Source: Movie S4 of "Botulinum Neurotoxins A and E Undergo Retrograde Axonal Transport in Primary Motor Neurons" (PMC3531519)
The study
The authors use cultured primary spinal cord motor neurons from rodent embryos (rat or mouse; not stated which for this movie) to follow what happens to botulinum neurotoxins A and E, and to their receptor-binding fragments, after neurons take them up.

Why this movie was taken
It is part of the characterisation of the axonal organelles that contain the binding fragment of botulinum neurotoxin E (HCE). Neurons in mass culture were incubated with fluorescent HCE (green, 7.5 nM) and Lysotracker Red (red, 50 nM), a dye that accumulates only in acidic vesicles, for 30 min at 37°C in depolarising medium (60 mM KCl), then washed and imaged live by time-lapse confocal microscopy. The two channels are merged in a single panel, so overlap would look yellow. The field shows a stretch of axon running horizontally; the cell body is out of view on the right. Frames are 4 s apart, played at 5 frames/s. No clock or scale bar is printed.

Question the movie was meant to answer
How do HCE-containing organelles move along the axon, and are they acidic?

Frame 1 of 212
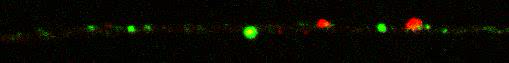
This axon is a two-way transport line, and the experiment asks which organelles carry the botulinum E binding fragment along it, and whether their lumen is acidic. Axonal microtubules generally point their plus ends away from the soma, so dynein hauls cargo toward the cell body and kinesins haul it outward. HCE binds polysialogangliosides and the lumenal domain of SV2, which synaptic vesicles expose when they fuse; high potassium drives that fusion, and endocytosis then takes HCE in. Recycling synaptic vesicles are acidified by the V-ATPase, and acidity lets whole toxin translocate its protease. HCE lacks the translocation and protease parts, so it reports only trafficking. In other work, tetanus toxin's binding fragment travels to the soma in near-neutral carriers, so acidity may distinguish the routes.

After the 30 min uptake, HCE already sits in discrete organelles of differing size strung along the axon. Two large Lysotracker-filled bodies, probably late endosomes, lysosomes or autophagic organelles, lie toward the soma and show little HCE; small HCE puncta sit beside the one nearer the soma. Most HCE organelles show little Lysotracker. The largest has a mixed-signal core, suggesting some acidity, though bleed-through from so bright a spot could mimic it. One frame cannot show direction of movement.

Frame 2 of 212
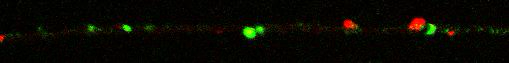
Both organelle classes now show likely transport toward the soma, as expected for dynein on plus-end-out microtubules. The distal of the two large Lysotracker-filled bodies has advanced somaward, while its partner has barely shifted, so neighbouring acidic organelles on the same axon differ in motor engagement or tethering. The HCE carrier that lay between them has left its position, and a brighter, crescent-shaped HCE organelle now sits just past the nearly stationary body. If these are the same carrier, it covered nearly twice the distance of the acidic body and passed the other without visibly merging; a 4 s gap leaves this identity uncertain.

A smaller HCE organelle now adjoins the largest one, having either arrived or separated from it. The largest organelle's mixed core is somewhat weaker but still present, so its acidity stays undecided. Several other HCE puncta barely moved, so they are probably paused or tethered. A Lysotracker-positive organelle has also appeared at the distal edge.

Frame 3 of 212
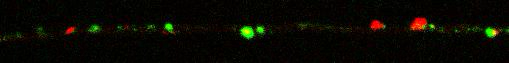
Transport toward the soma continues, and the carriers run at different speeds along the same axon. The trailing large acidic body keeps its earlier pace and closes on its nearly stationary partner. The bright HCE carrier beside that partner has apparently gone about twice as far, leaving a small HCE punctum like those seen there at the start. Repeating its earlier step size supports the identity suggested last time and argues that it passed the acidic body without delivering its load.

It now abuts a Lysotracker signal on its somaward side, probably the small acidic organelle that was ahead of it. Their narrow overlap fits contact or close passing better than an acidified HCE lumen, although motion between channel scans could offset the signals.

Farther out, another HCE carrier has probably advanced, and the acidic organelle from the distal edge seems to have run fastest, so fast dynein-type transport is not exclusive to HCE carriers. The largest HCE organelle and its neighbour remain parked and separate.

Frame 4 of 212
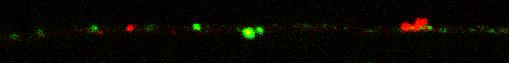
The distal large acidic body has caught up with its nearly stationary partner. It kept its somaward pace, and the two Lysotracker-filled bodies now touch but remain distinguishable as two lobes. This could be docking before fusion of late endosomal or lysosomal organelles, or simply one overtaking the other in a narrow axon; separation in later frames would favour passing.

Farther out, an HCE carrier has moved toward the soma, leaving behind the faint Lysotracker signal that lay beside it. That separation argues they were distinct organelles, not one acidified HCE carrier. The fast acidic organelle has probably gone about twice as far, passing an HCE punctum that stayed put, so close encounters here need not end in fusion. A dimmer acidic spot beside that punctum makes this track less certain.

The leading bright HCE carrier is no longer visible, probably having left the field somaward. The largest HCE pair remains parked.

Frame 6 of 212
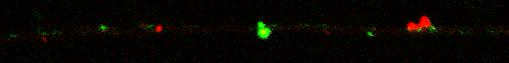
The largest HCE organelle has begun to move, so "parked" was only a pause. It held for 4 s and then shifted somaward, farther than the small drift its neighbours share. Its companion has probably been exchanged: the distal HCE carrier closed on it as the earlier companion disappeared, and the new pair then advanced in contact, still as two bodies. A backward hop by the old companion is less likely, because the distal carrier would then also have to vanish. A new, slim HCE punctum nearer the soma is little more than half as bright as the departed companion, so it is probably another carrier; the companion may still be hidden against the large organelle.

The large organelle's mixed core is present throughout; weak acidity or bleed-through both remain possible.

The fast acidic organelle nearly stopped, then ran past a stationary HCE punctum without visibly taking it along, a stop-and-go pattern typical of motor-driven cargo. The two large acidic bodies now stay together and nearly still, which favours docking over passing, without evidence of fusion.

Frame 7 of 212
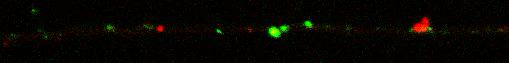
The largest HCE organelle has taken a second, smaller step toward the soma, beyond the slight drift of nearby puncta, so its dynein is probably still engaged; two steps do not show that the run will last. Two HCE bodies now lie ahead of it where only one companion was attached. The companion probably passed to the somaward side, becoming either the nearer body or the one farther ahead; the other could be a fast arrival or a piece split from the large organelle. Four-second sampling cannot decide.

The mixed core travels with the large organelle. Its slight offset toward the trailing side is no larger than when the organelle was parked, so it does not separate real acidity from bleed-through.

The two large acidic bodies have drawn closer, with the distal lobe moving into its partner. This strengthens docking, but fusion is unproven. The previously fast acidic organelle has stalled. The slim HCE punctum has left its place nearer the soma as a similarly slim, dim one appears distal to the large organelle. If they are one carrier, it ran outward past the whole group in 4 s, faster than any organelle followed so far.

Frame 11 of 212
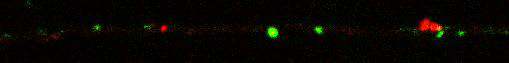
HCE now also travels away from the soma, so this axon carries it both ways. The small HCE punctum distal to the largest organelle covered two long, nearly equal outward steps in 8 s, passing the stalled acidic organelle and a lingering HCE punctum, then was lost distally. If it is also the slim punctum that vanished nearer the soma, its outward run was longer still. This sustained outward motion suggests kinesin-driven transport.

Somaward, one HCE carrier advanced slowly, while the one ahead sped up and probably slipped past the paired acidic bodies, emerging strongly HCE-positive and without obvious Lysotracker. This again argues against delivery into them.

The largest HCE organelle stopped almost at once and stayed put, keeping its mixed core. Its HCE-bright area is about a third smaller than at the start, so it may have shed HCE-containing membrane, although defocus or bleaching could contribute.

The acidic pair has rearranged along the axon but remains two lobes. Mixed signal at its somaward tip once resolved into adjacent HCE and Lysotracker spots, favouring apposition over a shared lumen.

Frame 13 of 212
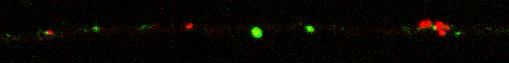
Individual HCE organelles also reverse, so outward traffic is not confined to a separate set of carriers. The largest HCE organelle waited 4 s, then stepped away from the soma. Its somaward neighbour stepped outward first and then stopped, while nearby puncta held position. These unsynchronised reversals argue against axon drift and probably reflect shifting dynein-kinesin balance on each organelle. The large organelle's mixed core stays central, leaving acidity or bleed-through unresolved.

The stalled acidic organelle resumed steady somaward travel. Distally, paired HCE and Lysotracker signals advanced about three times faster, with Lysotracker leading. This is the clearest candidate yet for an acidic HCE carrier, its offset perhaps due to motion between channel scans, but faint HCE near both sites could mean an acidic organelle passing stationary puncta.

The large acidic pair formed a continuous arc, then reopened into lobes with HCE between them, favouring reversible contact over complete fusion. An HCE carrier probably left its tip, briefly overlapped the punctum ahead, and exited somaward.

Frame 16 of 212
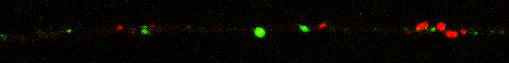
Acidic organelles are running past HCE carriers here rather than joining them, so the two cargoes share a track but largely keep separate lumens. The mid-axon acidic organelle ran somaward, slowed for about 4 s against the largest HCE organelle, then probably ran on past it and its neighbour. Both kept their HCE, so the contact was probably crowding or transient tethering. The large organelle's mixed core remains unresolved.

Distally, the HCE-Lysotracker pair split: HCE advanced, then stopped, while the acidic body sped ahead. My "clearest candidate" for an acidic HCE carrier was therefore probably two organelles travelling close together. A nearby HCE punctum probably ran somaward into a fainter one, giving a brighter spot; fusion and overlap look alike.

The large acidic group is spreading: one two-lobed body slid somaward as the distal lobe edged outward, so docking was reversible. Ahead, a small acidic body briefly overlapped HCE, then the two separated.

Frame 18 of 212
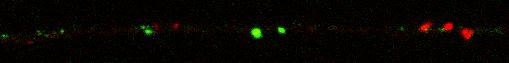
The axon is sorting neighbouring organelles in opposite directions, so transport direction is set on each organelle. The acidic organelle beyond the largest HCE organelle's somaward neighbour made a long somaward run, leaving that neighbour's HCE behind. The neighbour then moved outward, slowly at first and then about five times farther in the next 4 s, closing on the largest organelle. That organelle held, then edged outward, with its mixed core unchanged. Opposing motion confirms separate cargoes, probably dynein- and kinesin-driven.

The running acidic organelle is then lost, probably overlapping the distal large acidic body; fusion is unproven. That body has barely moved while its partners crept somaward. A small acidic body met the leading one, now a single irregular mass, so they are docked or fusing. An HCE punctum caught up with the middle body and overlaps only its trailing rim, again favouring apposition.

Distally, an acidic organelle probably slowed while passing HCE, then continued somaward; a dim acidic spot may have run outward.

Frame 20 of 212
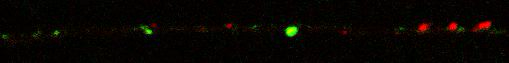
The two central HCE organelles have met, and they probably now travel toward the soma as one unit. The smaller neighbour moved outward while the largest organelle reversed somaward, so they touched as two bodies; 4 s later a single, slightly elongated HCE body lay much farther somaward. Fusion of like carriers would explain this, but so would tight docking or overlap below the resolution. The faint HCE punctum left behind looks too dim to be the neighbour, though it could be a fragment. The mixed core moved along with the body, so it belongs to this carrier, but its acidity remains unresolved.

Distally, one acidic organelle accelerated somaward, while another stayed beside its HCE punctum. A dim acidic spot also appeared ahead of the HCE pair; its origin is unclear.

The leading acidic mass showed two lobes, then stretched along the axon as it advanced, probably under dynein pull. HCE moved from the trailing to the leading side of the middle acidic body, supporting passage rather than delivery.

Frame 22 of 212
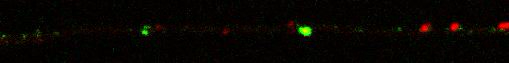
The two joined central HCE organelles still behave as one unit and have slowed: a modest step was followed by a much smaller one while the single body held together. This strengthens fusion or tight docking over chance overlap. Whether the slowing is a stop or only a pause cannot be told yet. The mixed core shifts within the body by no more than it did when the largest organelle was parked, so its position says little about acidity.

Behind them, an acidic organelle made two long somaward steps and now abuts their trailing side, still separate. Another replaced it in mid-axon, either after a very fast run from farther out or after leaving the distal HCE pair as a newcomer took its place there.

The stretched acidic mass shed or unmasked a small trailing lobe as its main body pulled somaward toward the edge of the field. The lobe was then lost, perhaps by rejoining. The middle acidic body stayed put while faint HCE edged ahead of it, again without evident delivery.

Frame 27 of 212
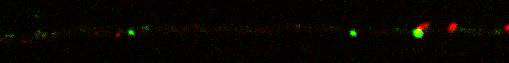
The joined central HCE organelles have come apart, so their union was probably reversible docking rather than full fusion. Their slowing was only a pause: the unit sped up again over successive steps toward the soma. At the fastest stretch a smaller HCE body stayed where the unit had just been, while the main one ran on. The detached body then edged somaward and back outward, as expected for balanced or weakly engaged motors; fission of a fused carrier would look similar.

The main organelle braked and now abuts the distal large acidic body, which held its place. Mixed signal is narrow and lies at their contact, so delivery is not shown.

A small HCE carrier probably sprinted in from the distal axon, several times faster, before being lost near this contact. The acidic organelle behind the large HCE carrier passed it and probably exited somaward. Distally, the HCE pair split as one punctum moved outward; acidic organelles probably ran outward too, but their tracks cross ambiguously.

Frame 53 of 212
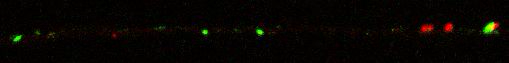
The largest HCE organelle has passed two large acidic bodies but now lingers with a third, so most contacts are brief while this one may be docking. It crept somaward past both of the near-stationary acidic bodies, riding beside the second for about 12 s; they kept their Lysotracker and gained no obvious HCE. It then reached the acidic body at the somaward edge, overlapped it broadly, and has stayed with it since about 160 s. Lysotracker first lay on its outward side and, by about 196 s, on its somaward side, before both edged outward. That argues for a loose tether or pivoting pair. Both signals still dominate opposite ends, so full content mixing is unlikely, and the overlap alone does not prove an acidic HCE lumen.

The detached smaller HCE body ran outward in bursts separated by a pause of about 30 s, so its weak motor engagement was temporary. The distal HCE punctum, long nearly still, ran somaward within about 12 s. Both then stopped without meeting. A Lysotracker-filled organelle entered distally and ran past the more distal of these stopped carriers within 12 s, taking no HCE along. A bright HCE carrier has newly appeared at the distal edge.

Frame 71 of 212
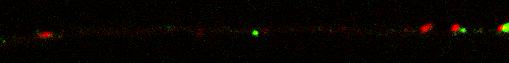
HCE carriers now cross this stretch of axon at very different speeds. The bright newcomer ran almost the whole visible axon within about 20 s, overtaking both paused HCE carriers and both large acidic bodies and leaving no visible HCE on them. The paused carriers behaved oppositely. The more distal one resumed running somaward, overlapped and then left its near-stationary neighbour, halted for about 4 s before the two large acidic bodies, then slipped past both and stopped just beyond the second. It stayed HCE-positive, with no clear Lysotracker, and the acidic bodies barely moved, which again favours passage over delivery. The brief overlap means the two carriers could have traded places.

HCE also still runs outward: a small, dim punctum swept past the parked carrier and through the distal axon within about 8 s, probably on kinesin.

At the somaward edge, the largest HCE organelle and an acidic body changed order repeatedly: the acidic signal lay ahead, then behind, then ahead, and finally behind again. That favours two jostling, perhaps loosely tethered organelles and weakens partial fusion, although more than one acidic body could be involved. The mixed core persists, so weak acidity remains possible. A bright, elongated acidic body has appeared distally.

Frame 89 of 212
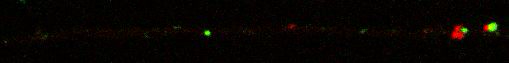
The largest HCE organelle now appears tethered to an acidic organelle. Lysotracker stayed on its outward side throughout this interval while the pair edged back and forth at the somaward limit of the field, and both then moved outward together. After the earlier changes of order, this long steady spell strengthens the case for a tether, though a loose one. The mixed signal grades from the contact into the HCE body, while the far side remains HCE-dominated, so partial mixing is possible but a fully shared acidic lumen is not shown.

The mid-axon HCE carrier, near-stationary before, crept outward and slowed almost to a stop, perhaps through weak kinesin engagement or opposing dynein. Acidic bodies meanwhile ran past it toward the soma, one within about 12 s, and left its HCE and slow outward course unchanged. A small HCE carrier also ran past it, covering much of the visible axon in about 20 s. Passage without delivery remains the pattern here.

The distal large acidic body held still, then moved somaward and met its partner as a lobed cluster; docking or overlap is clearer than fusion. The small HCE carrier stayed beside that partner throughout, still distinct.

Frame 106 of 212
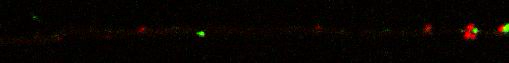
The largest HCE organelle and its acidic partner still behave as one tethered unit, but a flexible one. They moved to the somaward edge of the field, left it, and came back together about 12 s later, with Lysotracker again on the outward side. Independent organelles would be unlikely to leave and return together. Their order is not fixed, though: Lysotracker lay somaward at about 356 s and again near 380 s, perhaps because the pair pivoted. The two ends separated again afterwards, so full content mixing remains unlikely.

HCE also ran outward in a small volley. Around 400 s, at least two small, dim puncta ran from near the acidic bodies or mid-axon, past the parked carrier, into the distal axon within about 8 s. Their steps rival those of the fastest somaward carriers, so kinesin probably drives them.

The two-lobed acidic cluster and the small HCE carrier on its somaward side shifted slightly together and stayed distinct, which suggests they are docked without delivery. Just distal to the cluster, an acidic body stalled and grew more distinct, from arriving Lysotracker cargo, further dye accumulation or a focus change.

The mid-axon HCE carrier crept outward and then stopped, while an acidic organelle closed on it from the distal side.

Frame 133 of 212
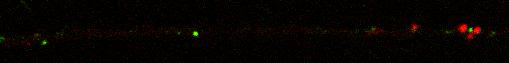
The axon has sent a burst of HCE carriers toward the soma. Three bright carriers entered distally within about 36 s. A slim one crossed the visible axon in about 24 s. A larger one ran past the parked HCE punctum to the acidic body beyond within about 36 s, slowing sharply at the punctum, so its pace was uneven. The third passed the punctum and ran on just ahead of a Lysotracker-filled organelle. The larger carrier paused beside the acidic body, dimmed by about half and was followed only by diffuse HCE farther on; it probably left focus, though dispersal is possible. That acidic body kept its slow outward creep and gained no lasting HCE, so passage still fits better than delivery. The parked punctum also only crept outward.

The tethered HCE-acidic pair left the field, re-entered and moved outward. Lysotracker overlapped HCE broadly for about 16 s, then emerged on the somaward side, and later crossed to the outward side as the pair turned and left the field again toward the soma. Pivoting or loose docking is likely. The HCE body keeps a mixed signal that the equally intense running carriers lack, making some acidity more plausible without proving a shared lumen.

The acidic cluster opened as one lobe stepped outward, and the small HCE carrier settled between the lobes, still distinct. Its somaward lobe then divided, giving three.

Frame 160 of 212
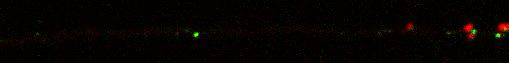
The axon keeps delivering HCE carriers toward the soma, probably by dynein, while the acidic organelles along the route stay HCE-poor. Two bright carriers in turn passed the parked HCE punctum, each covering half the visible axon or more within about 16 s, and were lost near the solitary acidic body. A diffuse HCE signal also came outward to that body, sat on its distal side, overlapped it once and was gone within about 20 s. The body kept no HCE, again favouring passage. Near the somaward edge, a fast carrier probably streaked past a resident HCE punctum, which was unchanged 4 s later; lasting fusion is unlikely. That punctum's mixed signal exceeds that of brighter running carriers, so weak acidity is plausible. A large acidic body entering from the soma side came alongside without engulfing it.

The cluster's third lobe left within about 8 s, probably toward the soma, so it had been docked rather than fused. The small HCE carrier stayed distinct beside the remaining two lobes for the whole 108 s, so prolonged contact need not mean delivery.

A distal HCE punctum advanced somaward, stalled for about 40 s, then ran outward unevenly and left the field, consistent with a shift toward kinesin. The parked punctum wobbled with no net movement, so its earlier outward creep has ended.

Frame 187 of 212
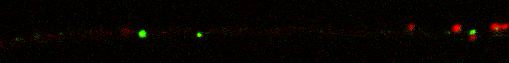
Dynein-type traffic continues in separate pulses, each HCE carrier at its own speed. One bright carrier from the distal axon passed the parked punctum and reached the solitary acidic body within about 36 s; an HCE streak near the somaward edge 8 s later is probably the same carrier leaving. A second, larger one followed, paused for about 8 s, then crawled toward that punctum at about a third of its early pace. A faint acidic body caught up with it, then stalled just behind, still separate. This carrier also holds a weak Lysotracker signal that earlier carriers just as HCE-bright lacked, so slight acidity is plausible and bleed-through less likely.

The parked punctum jumped somaward about 8 s after the first carrier had gone by, then slipped back. A tug by that carrier is therefore unlikely; brief dynein engagement fits better.

At the acidic cluster, an HCE punctum from nearer the soma moved outward and joined the resident one. The two stayed visible side by side, then became a single brighter body, suggesting fusion or tight docking between HCE carriers. As the cluster's distal lobe crept outward, HCE stayed against the somaward lobe, so it is selectively docked there, still distinct. The edge acidic body intermittently shows mixed signal, leaving limited HCE content or overlap possible.

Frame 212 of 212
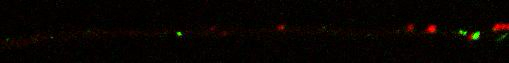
The axon's HCE carriers still run toward the soma, most of them apart from acidic organelles. The larger carrier crawled to the parked punctum, lingered there, sped up about fourfold, probably through fuller dynein engagement, then passed two acidic bodies and docked beside the cluster's somaward lobe. It stayed there about 40 s, HCE-rich and distinct. The parked punctum stepped outward as that carrier left it, then crept on.

A smaller carrier crossed most of the visible axon in about 28 s with Lysotracker at its trailing side in nearly every frame. This is the best candidate so far for a moving acidic HCE carrier, although two tethered organelles would look alike. Another small carrier followed without clear Lysotracker and passed a slow acidic organelle; an HCE streak near the somaward edge is probably this one leaving.

The resident HCE body slipped outward off the somaward lobe, so its selective docking was temporary. It repeatedly resolved into two spots, favouring docked HCE carriers over complete fusion. The cluster's distal lobe wobbled outward.

Overall, HCE moves both ways: bright carriers run mainly somaward, mostly without clear Lysotracker, while small, dim puncta run outward about as fast. Weak acidity in a minority, including the large mixed-core organelle and the parked punctum, is plausible.

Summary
Neurons take up HCE by endocytosis, and microtubule motors carry the resulting organelles along the axon, probably dynein toward the soma and kinesins outward. Lysotracker marks acidic organelles on the same track. At 0 s, HCE already sat in discrete organelles, mostly without clear Lysotracker. By 24 s, the largest had paused and then moved somaward; a small carrier ran outward by 40 s, and the largest reversed by 48 s. It joined a neighbouring HCE organelle by 76 s, ran somaward with it, and separated from it by 104 s. It passed two large acidic bodies, then stayed with another from about 160 s. The two moved together in changing order, leaving and re-entering the field, until both left toward the soma at about 524 s. Further HCE carriers ran somaward, some crossing the field in about 24 s, past acidic bodies that gained no lasting HCE. Small, dim HCE puncta also ran outward at about 235 and 400 s. From about 800 s, a large HCE carrier lay against a remnant of the acidic cluster, still HCE-dominated. Individual carriers ranged from steady runs to long pauses.

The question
The movie answers this partly. Movement is clear: HCE organelles travel both ways, stop and start, and reverse. Bright carriers give the most and clearest fast runs, toward the soma (frames 53–58, 112–123, 141–151, 166–175, 196–209). Small, dim puncta run outward about as fast (frames 7–9, 59–61, 100–102, 108–110). With no scale bar and 4 s sampling, I cannot give absolute speeds or follow every carrier. Acidity is answered for most running carriers: many of the brightest show almost no Lysotracker and leave acidic bodies HCE-poor (frames 113–122, 141–151). This resembles the near-neutral carriers of tetanus toxin's binding fragment in motor neurons [PMC2677547]. A minority keeps a weak Lysotracker signal: the largest organelle, the long-parked punctum, and a large late carrier (frames 176–199). Equally HCE-bright carriers lack it, so bleed-through alone is an unlikely explanation. One small carrier ran with Lysotracker trailing it (frames 196–203), either as an acidic carrier or with a tethered neighbour. One axon cannot give proportions.

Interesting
1. HCE carriers reverse individually while neighbours hold still or move oppositely (frames 11–18). Each organelle may carry both motor types; in a purified system, dynein and kinesin on one vesicle suffice for runs, pauses and reversals [PMC10662051]. I am confident of reversal, but not of motors. Faster imaging with acute dynein or kinesin inhibition would test it.

2. HCE organelles linger against acidic bodies while largely keeping distinct signals (small carrier, frames 64–160; largest organelle, frames 41–132). This could be tethering without fusion, or crowding in a narrow axon. I am fairly sure of prolonged contact. Joint exit and return favour tethering for the largest pair, but do not prove it. Depleting Rab7 or HOPS, with super-resolution imaging and a lumenal mixing assay, would distinguish these; a ratiometric pH-sensitive HCE would test acidity.

3. Two HCE organelles appeared to join, run together and separate (frames 20–27). This could be reversible docking, kiss-and-run fusion, or fusion followed by fission. Confidence in the joint run is moderate; confidence in the mechanism is low. Photoconverting HCE in one partner would show whether contents mix.

